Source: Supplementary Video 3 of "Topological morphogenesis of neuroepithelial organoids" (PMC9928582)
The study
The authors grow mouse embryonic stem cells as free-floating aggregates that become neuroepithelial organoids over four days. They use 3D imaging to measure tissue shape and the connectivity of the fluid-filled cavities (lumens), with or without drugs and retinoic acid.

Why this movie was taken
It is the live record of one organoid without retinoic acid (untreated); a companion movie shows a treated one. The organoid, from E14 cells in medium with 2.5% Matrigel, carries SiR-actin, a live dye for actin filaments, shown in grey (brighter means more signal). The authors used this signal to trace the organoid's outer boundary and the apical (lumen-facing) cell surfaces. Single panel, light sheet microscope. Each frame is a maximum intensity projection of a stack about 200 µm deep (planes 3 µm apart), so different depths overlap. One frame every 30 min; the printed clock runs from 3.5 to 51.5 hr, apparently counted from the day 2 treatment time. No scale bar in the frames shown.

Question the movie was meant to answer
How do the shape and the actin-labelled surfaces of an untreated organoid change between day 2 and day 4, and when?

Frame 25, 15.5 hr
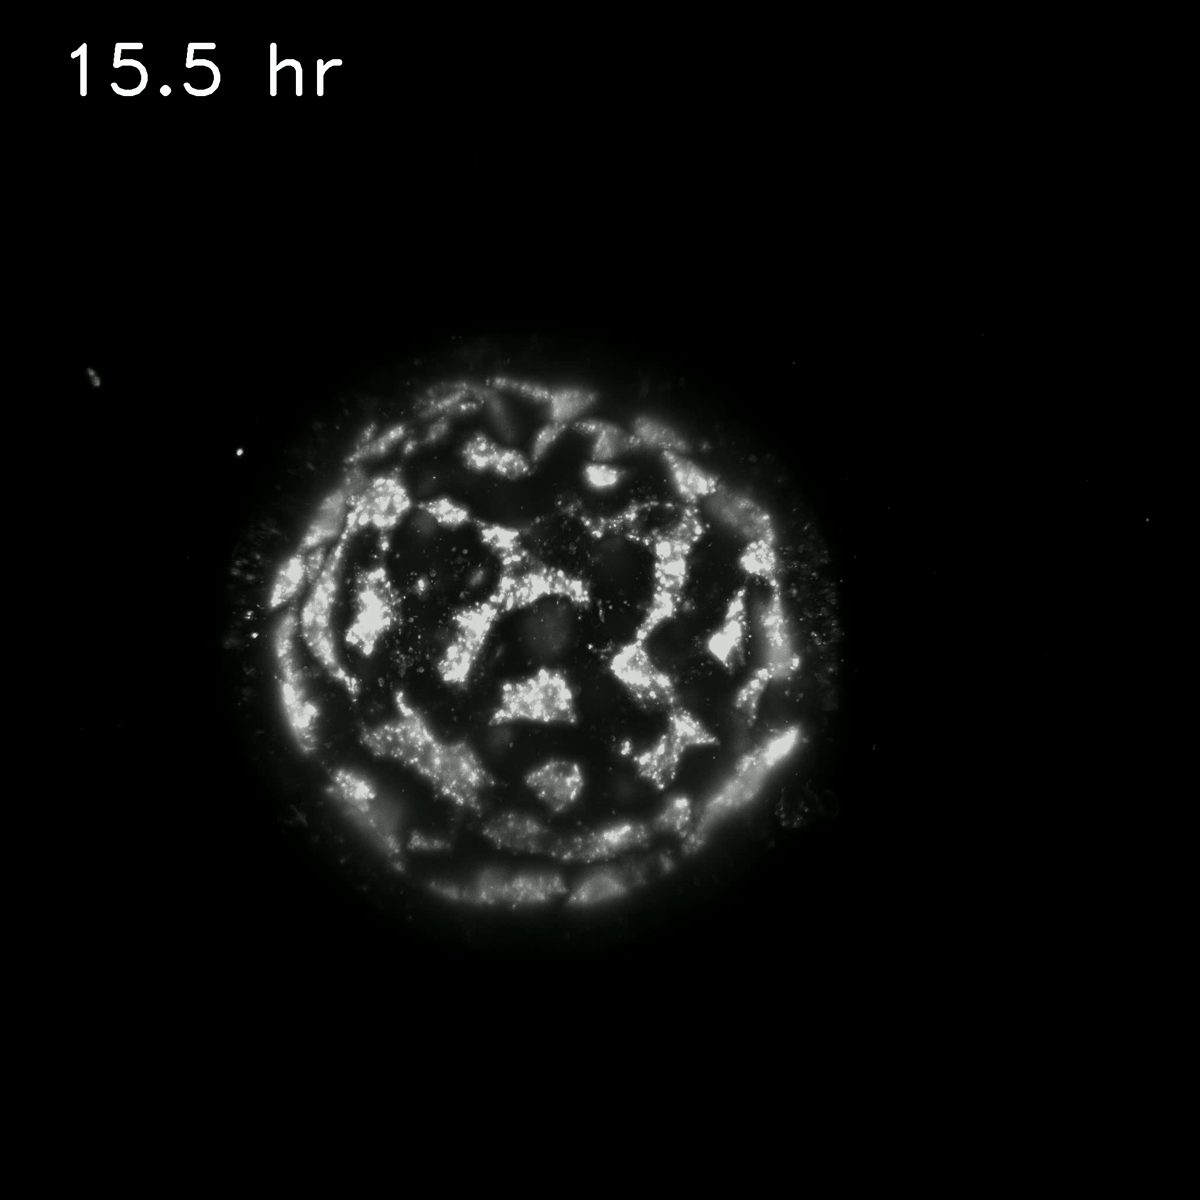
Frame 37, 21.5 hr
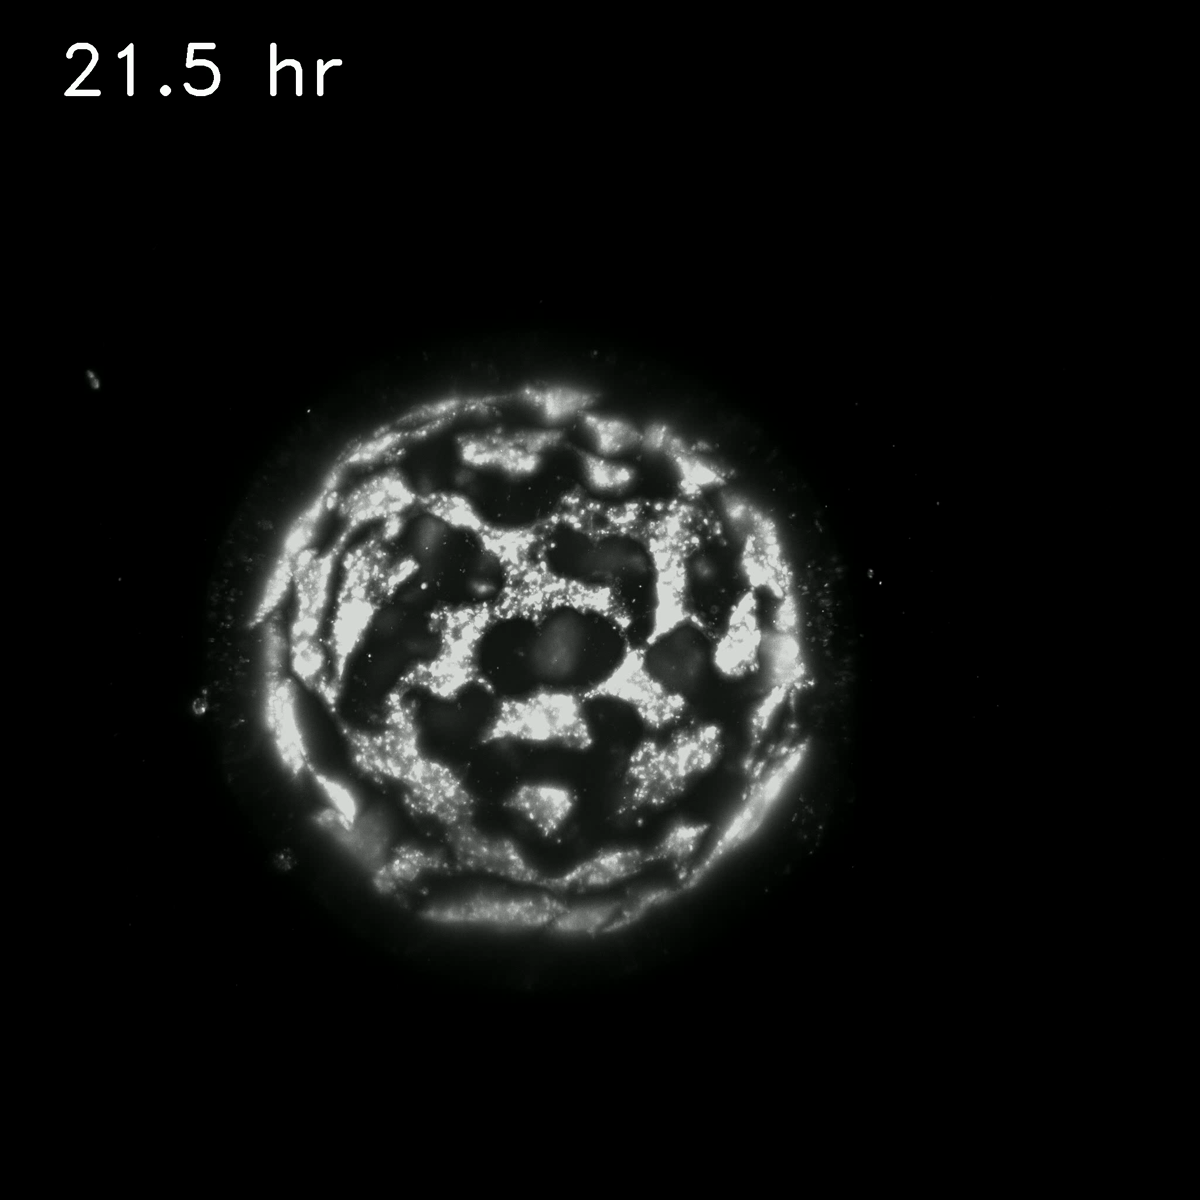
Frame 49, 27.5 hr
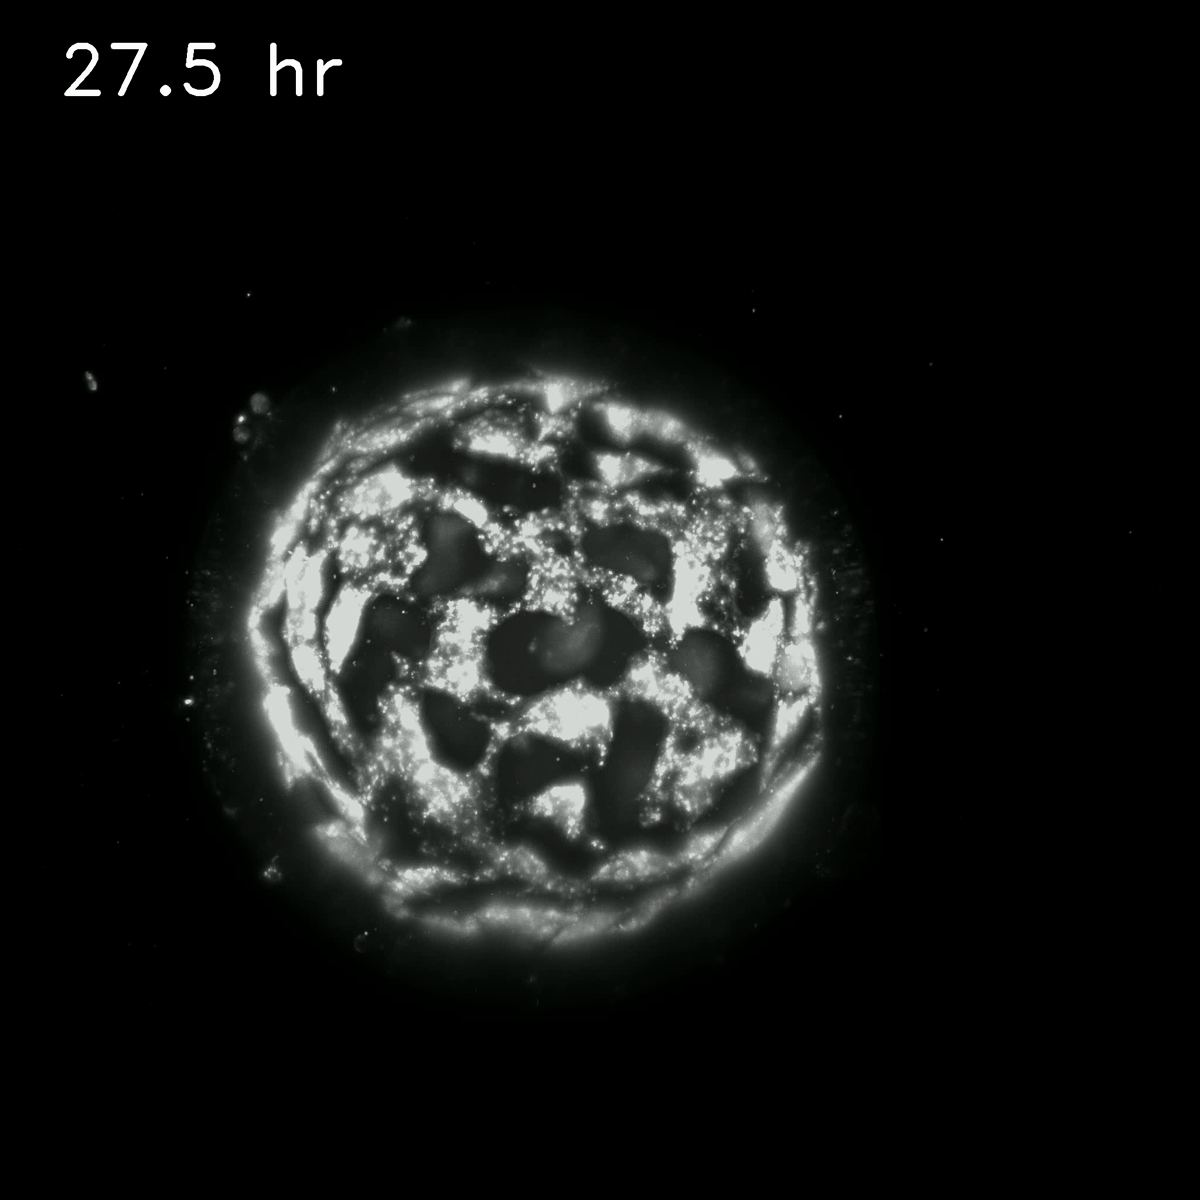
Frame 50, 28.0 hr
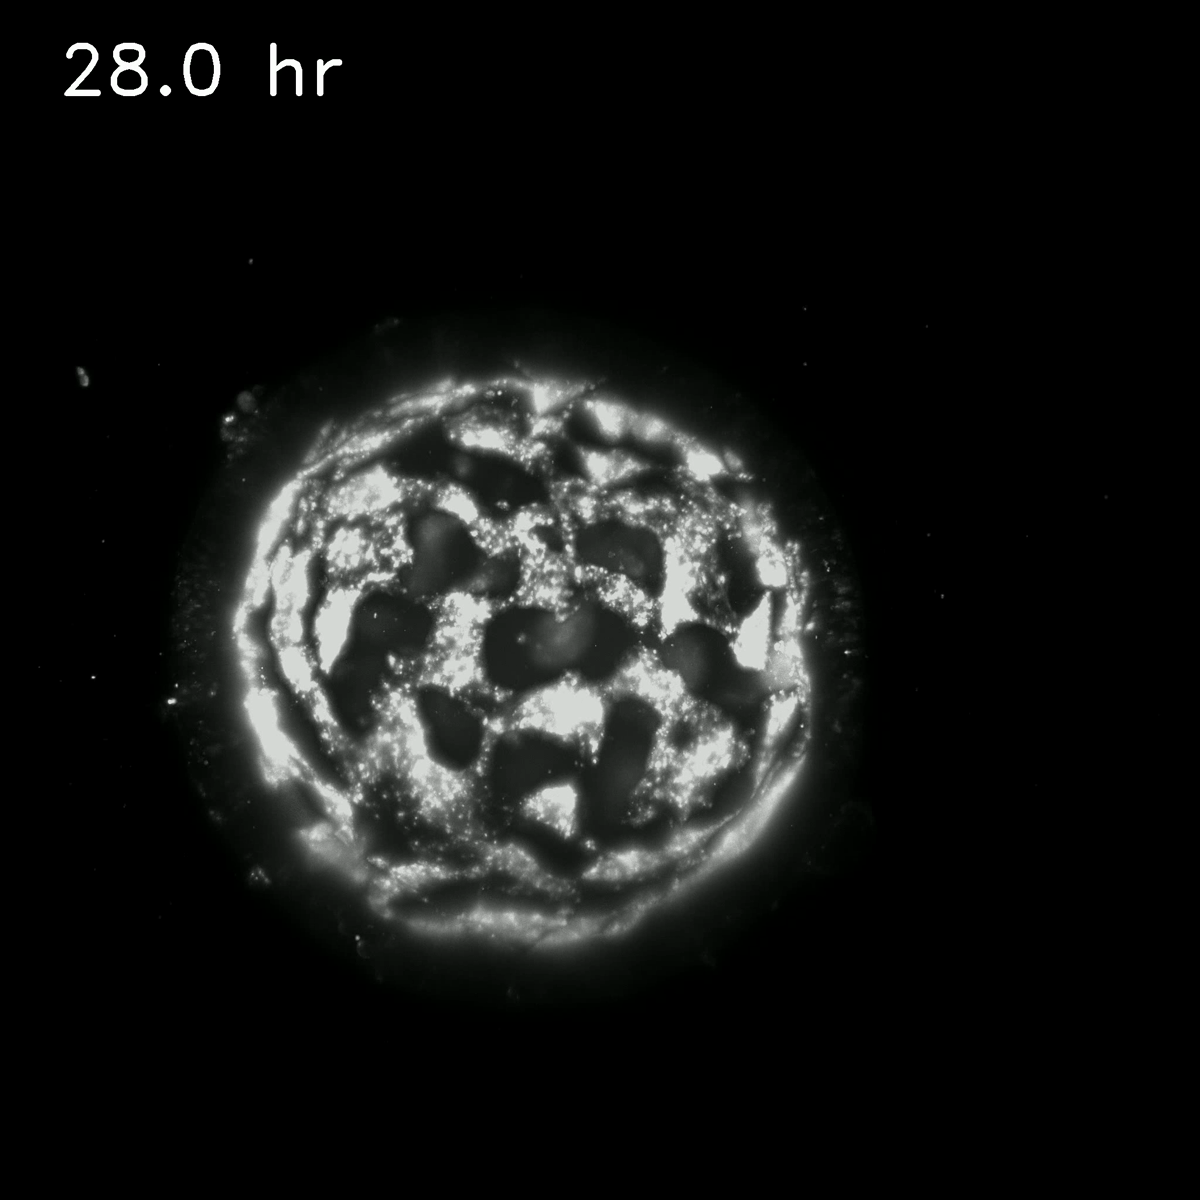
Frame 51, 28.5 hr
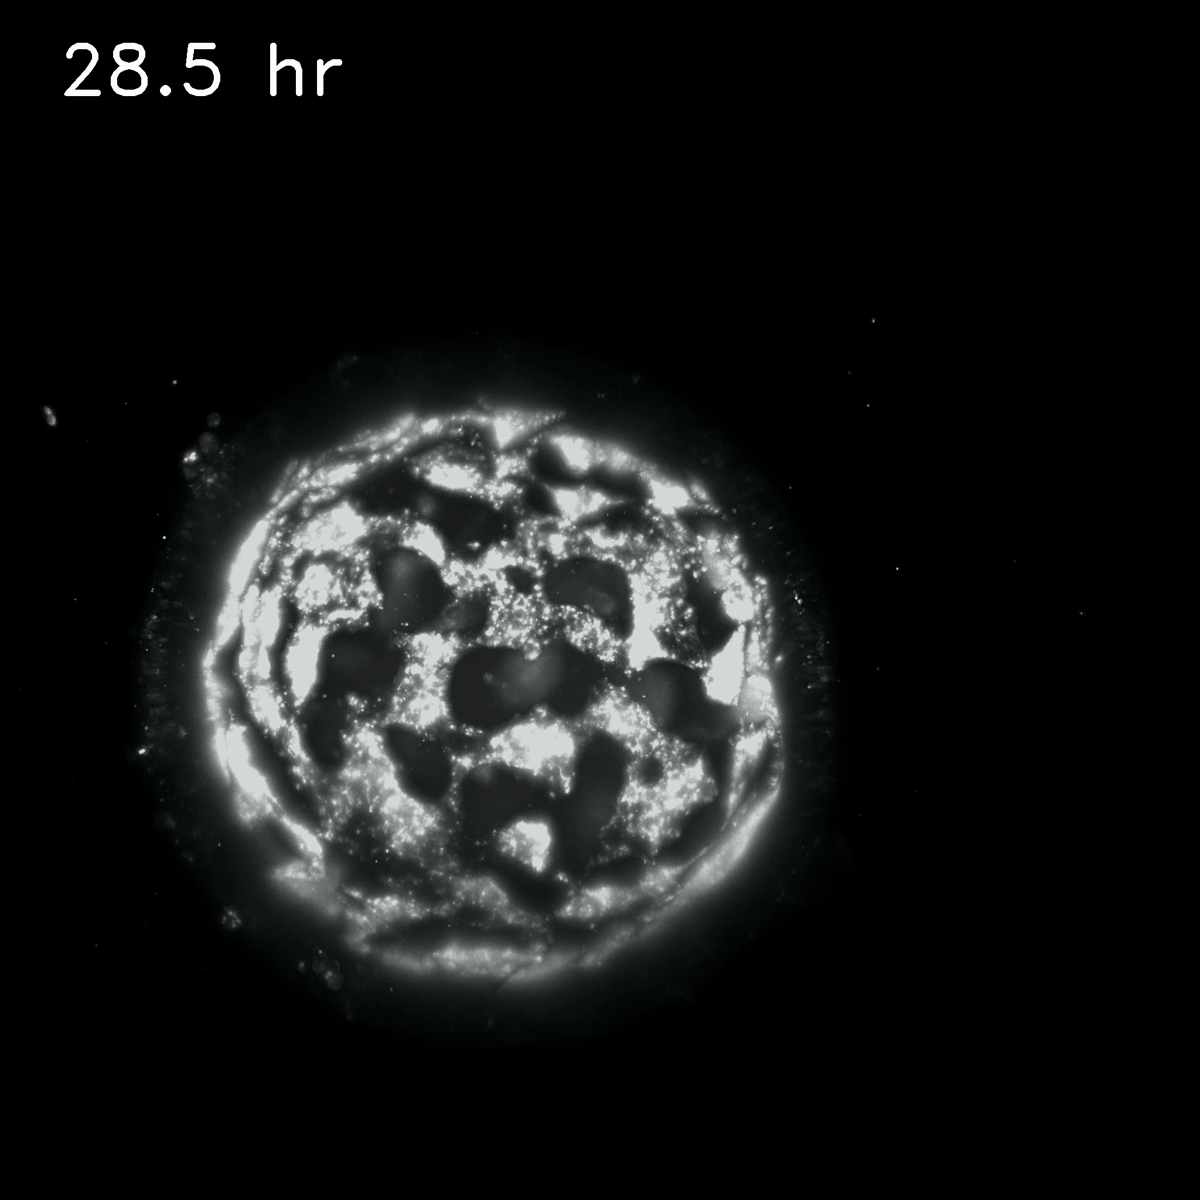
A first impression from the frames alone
The central gap may have been two cell columns long before it divided. From about 14 hr, part of the central gap holds a dim, smooth haze. By about 28 to 34 hr the haze lies mainly in the half nearer the chain, and a shallow waist appears beside it. When the gap pinches at 40.5 to 43 hr, it splits roughly at that waist into a darker lobe and a hazier lobe. The two lobes then behave differently, and the hazier one shrinks and fills first. This suggests that two tissue columns of different height or backing apical surface were present from early on, so that the split revealed an existing boundary. If the gap really is a column of cells crossing a lumen, its split would raise the number of holes in the apical surface, and its later closure would lower it. The two-column reading is inference; the haze and the place of the split are visible.

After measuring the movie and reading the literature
Hazy patch in gap is probably inner lumen
In one organoid, a dim patch in the central gap lies where the authors' own 3D tracing shows a small separate apical body, probably an inner lumen, so the haze does not by itself show that the gap was two cell columns before it pinched.

The tests that would decide this, optical reslices, labelled cells and a genus count, could not be run on projections. What follows concerns one gap in one organoid.

In an untreated neuroepithelial organoid, dark gaps are places where the bright apical sheet is missing; the paper calls them passages and draws them as cell-filled links between wall and core. The first reader saw haze in the central gap and proposed two tissue columns there before it divided.

The haze is real: a discrete patch of 43-72 grey over 19-32, visible from about frame 18-22. It is not a half. It sits mid-gap at frames 34-46 and on the waist in 4 of 4 usable frames from 50 to 60. Later frames could not be measured. Only after about frame 80 is the chain-side lobe clearly hazier, and the other lobe has its own spot. The pinch near 41 hr is visible but faint; a barrier registers only from 43.5 hr and never approaches apical brightness. The waist appeared close to a sample jump at frames 51-53. The order of shrinkage is unclear: the darker lobe shrinks first, the hazier one ends smaller, and the masks are noisy.

The authors' surface of this organoid, aligned to the live movie, shows a closed apical body at the haze. In the 8 of 13 sampled frames where that body was isolated, its pixels outrank the gap (AUC 0.94-0.99), and no displaced copy was brighter in 7 of 8. Later the sheet edge overlaps it, and a thin bridge spans the gap with the body beside or behind it. The best reading is a small inner lumen seen through the gap. Its depth and its fluid content are inferred.

Several results count against certainty. The surface comes from the same dye. Late alignment is poor. Across other gaps, only 32 of 58 dim blobs in three frames (the same blobs may recur) lay near any traced surface, more than the 16-25% expected by chance but often at sheet edges.

Inner lobules beneath the shell are in Fig. 1b and Extended Data Fig. 1; self-fusion of the sheet making passages, and genus rising then falling, are the paper's main result. The event is in the paper's own videos, though undescribed. Two columns are neither shown nor needed. What remains is one coincidence between an inner body and a later split. It could be tested by asking, in the authors' three untreated live organoids, whether new bridges form over inner lobules more often than chance.

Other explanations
1. Two cell columns from about 14 hr: about 5%. For: haze and waist coincide in 4 of 4 frames 50-60; the hazier lobe ends smaller. Against: the haze is a patch in mid-gap, matched by a traced apical body in 8 of 8 frames where that body was isolated; the darker lobe has haze too. SiR-actin in projection cannot show a cell boundary, so this is unsupported rather than excluded.
2. Pure blurred light from another depth, thresholded as if a body: about 15%. For: smooth, dim, drifts from mid-gap to waist; only some hazes in other gaps have a traced body. Against: a compact closed body recurs across hours.
3. The inner body docks and helps form the bridge, as an addition to the best explanation: about 15%. For: haze on the waist; body lies between the two holes at surface frames 84-90. Against: bridge drawn in front of it at frames 78-82; one event; overlap can mimic docking.
4. The waist partly a change of view at the frame 51-53 jump: possible, about 15% as a contributor. Against: the waist persists and deepens for 12 hr afterwards.

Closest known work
PMC9928582 (source, opened): same organoid; reports cis fusion making passages, inner lobules, genus rising and falling; differs only in not describing this gap or the position of an inner lobule relative to a split. PMC12238380 (opened in part): lumens nucleate and fuse to one in MDCK, pancreatic and epiblast spheres; no passages in what I read. PMC12807866 and PMC12390842 (search openings only): lumen shape by pressure and proliferation; brain organoid light-sheet imaging. Left as new: only the unproved coincidence of one inner body with one split.

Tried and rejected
First registration script printed nothing. First gap tracker leaked (22); second lost the gap (25). The two-lobe version (28) mis-split frames 34-49, 63, 68 and 93, and its haze marker jumped to gap edges in most frames after 60; only frames 50-60 are used for haze against waist. Its unrestricted saddle was replaced by a corridor measure (34), which registers no barrier until frame 81 although beads are visible at 76. The test across other gaps (41) was only partly favourable. RA movie and surface (9, 27): no splitting gap in the frames viewed.

